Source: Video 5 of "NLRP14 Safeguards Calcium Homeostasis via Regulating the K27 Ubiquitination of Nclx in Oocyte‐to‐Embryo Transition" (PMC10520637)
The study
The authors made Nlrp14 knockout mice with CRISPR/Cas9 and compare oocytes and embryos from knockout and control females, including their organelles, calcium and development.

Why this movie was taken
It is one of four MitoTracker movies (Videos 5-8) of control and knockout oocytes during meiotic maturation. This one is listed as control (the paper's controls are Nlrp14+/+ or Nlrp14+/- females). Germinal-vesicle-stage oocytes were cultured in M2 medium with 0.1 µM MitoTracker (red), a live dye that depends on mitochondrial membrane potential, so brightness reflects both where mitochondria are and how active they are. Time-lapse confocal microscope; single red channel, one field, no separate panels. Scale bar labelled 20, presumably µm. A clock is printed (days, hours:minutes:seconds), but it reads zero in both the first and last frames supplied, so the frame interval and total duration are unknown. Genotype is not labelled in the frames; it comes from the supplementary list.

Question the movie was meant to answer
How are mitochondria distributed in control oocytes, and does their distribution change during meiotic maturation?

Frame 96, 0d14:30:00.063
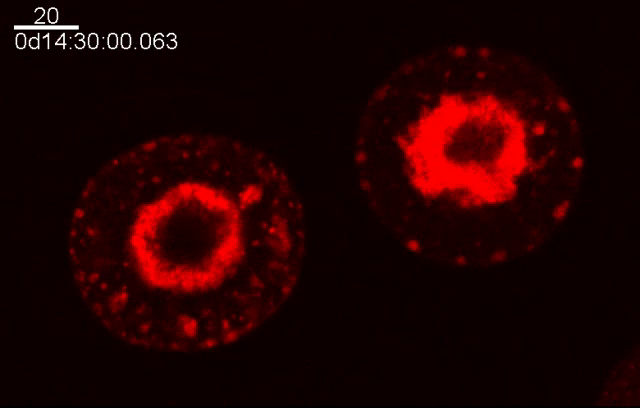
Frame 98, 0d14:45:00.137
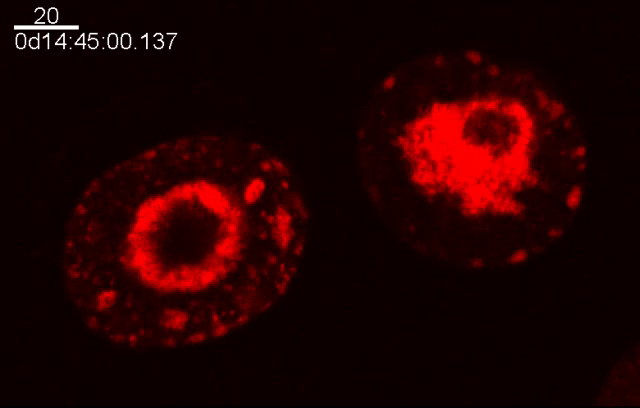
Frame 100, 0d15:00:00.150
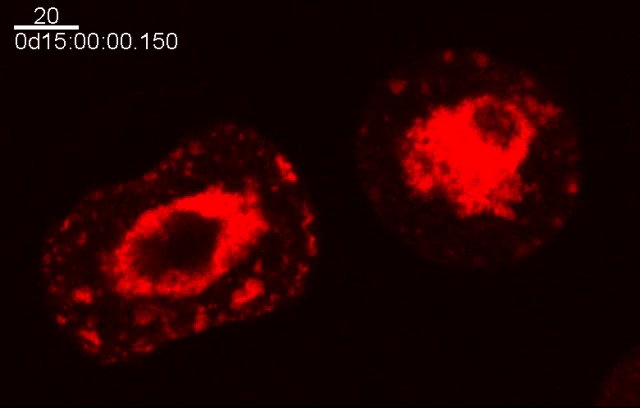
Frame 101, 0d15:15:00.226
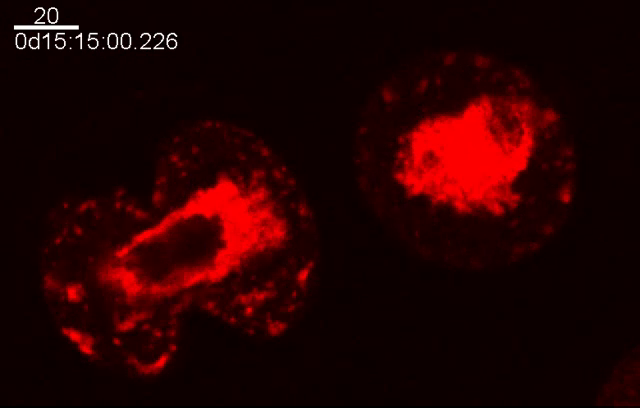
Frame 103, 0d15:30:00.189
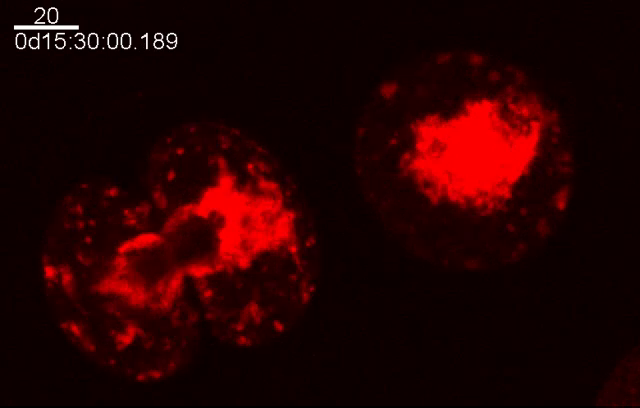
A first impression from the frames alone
Control oocyte divides into two similarly large cells instead of extruding a polar body. Seen: after many hours as a round cell with a central mitochondrial ring, the oocyte elongates (14:30-15:00), furrows across the middle of the mitochondria-free zone (15:15) and shows a continuous cleft between two large cells by 15:45. The ring stretches along the axis and is pinched in two, which argues against random fragmentation. Established: mouse meiosis I is normally highly asymmetric, and near-equal division can follow failed spindle migration (PMC4074394). Inference: the spindle never left the centre. The very tight ring may have contributed, since forced mitochondrial clustering around the spindle blocks migration elsewhere (PMC6959240). Imaging or dye stress is an equal candidate. The division also matters for using this oocyte as the control.

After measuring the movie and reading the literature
Control mouse oocyte splits nearly in half
In a movie meant to show normal egg maturation, one control mouse oocyte kept a mitochondria-ringed clear zone at its centre for about 12 hours and then split into two large cells instead of budding off a tiny polar body.

Mouse oocytes normally move the first meiotic spindle to the cortex and shed a tiny polar body. One of three control oocytes in Videos 5 and 7 did not; it is also the only control seen to divide, so no rate follows. The tests that would settle what happened (DNA, tubulin, z-stack, later frames, undyed siblings) cannot be run on this single-plane, single-dye movie.

What is seen: by 1:30 mitochondria ring a clear zone, which stays within about 2 µm of the cell centre until about 14:00. From 14:30 the cell elongates to an aspect ratio of 1.52; the clear zone stretches with it, and both sides furrow at 15:15. At 15:45 a continuous line separates sections of 2281 and 2819 µm², ratio 1.24 at every threshold. Duplicate frames and the final loop do not affect this.

The best reading is meiosis I from a spindle that stayed near the centre. Spindle position and chromosome segregation are inferred. Evidence that limits it: the clear zone and cell axes differ by 25 degrees at 14:30 before aligning, the cell's section shrinks 9% just before division, and the neighbouring oocyte shifts at the same time, so focus may have changed. That could alter the section shown, but not create progressive cleavage in one cell.

The clear zone does move off centre in control Video 7 and knockout Video 6, though neither track is smooth, and knockout Video 8 shows a small polar body at 13:45. Of two completed divisions in four movies, one is near-equal.

The first reader suggested that the tight mitochondrial ring held the spindle. Published clustering does block migration, but the neighbouring oocyte has a more concentrated ring and its clear zone visibly leaves the centre. Cause is untested; dye, light, culture or a poor oocyte are at least as likely.

The source paper's text on this experiment, Figure 5 and Figure S3 do not report the division. The phenomenon is known: PMC3256179 shows near-equal division from central chromosomes after cAMP elevation, others after DMSO or inhibitors, and one study's controls had 11-19% large polar bodies. What remains is a single further case. The mitochondrial signal ends 64% in the product with 55% of the section, which might be movement, membrane potential, saturation or focus.

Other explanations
1. Fragmentation (about 8%): against, furrow crosses the middle of an elongating zone, is two-sided, and each product gets a clear zone. For, no DNA label.
2. One product small out of plane (about 5%): against, sections are about 43 x 69 and 48 x 76 µm with a full-width cleft. Volume ratio unknown.
3. Zygote or other cell (about 5%): against, a single eccentric clear zone at time zero and Methods naming GV oocytes. For, no transmitted light, so no nucleolus or polar body check.
4. Furrow regresses later (open): PMC3256179 shows symmetric furrows that regress; the movie ends at 15:45. This would change the outcome, not the furrow position.
5. Focus or stage shift at 14:15-14:30: supported as a contributor by the upper oocyte (centroid y 144.6 to 154.9 px, area 3781 to 3992 µm²) and by the lower oocyte's section change. It cannot alone make progressive cleavage in one cell.
6. Spindle axis or movement along z before 14:30: a round hole fits an end-on spindle, so z movement is untested. The central furrow argues against full migration.
7. cAMP drug: IBMX or dbcAMP gives this phenotype. Methods name none for these movies; not testable.

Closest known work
Nearest: PMC3256179 (opened, passages): 27.86% of IBMX-treated oocytes divide into two similar cells, with central chromosomes and central furrow; no control did. Same outcome; it has DNA label and a drug, this is an untreated (dye-exposed) control.
PMC6168559 (opened, passages): central anaphase gives near-symmetrical cleavage in inhibitor-treated oocytes.
PMC4074394 (opened, passages): 2-4% DMSO blocks migration and gives 2-cell-like oocytes; 0.5% or less has no effect.
PMC11095938 (opened, passages): control groups already show 19.05% and 10.85% large polar bodies (over one third of oocyte diameter), not necessarily halves.
PMC6959240 (opened, passages): tight mitochondrial clustering prevents migration.
PMC9619047 (opened, passages): normal oocytes gather mitochondria round the spindle, then carry them to the cortex.
PMC11484396 (opened, passages): no perispindle clustering in fresh fixed MI oocytes.
PMC8962687: abstract only. Dalton and Carroll 2013, on biased mitochondrial inheritance: not openable.
Left as new: only one mitochondrial-label time series of such a division in a control, with a possibly uneven signal split.

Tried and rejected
Watershed cut missed the cleft; replaced by darkest-line fit. Darkest-point tracking failed on Video 5 (picked cytoplasm outside the ring) and on Video 6 (bad mask); replaced by ring-hole centroid and a new mask. In Video 8 it gave scattered values (0.11-0.37), so no migration claim is made for it. The upper oocyte's hole track is unreliable once the ring saturates; only its visible movement is used. Polar body in Video 8 seen, not measured. Ellipse volumes not used. Mitochondrial mass claims rejected. A general failure of migration under these conditions is rejected: clear zones move off centre in Videos 6 and 7 (one oocyte each), and Video 8 shows a small polar body.

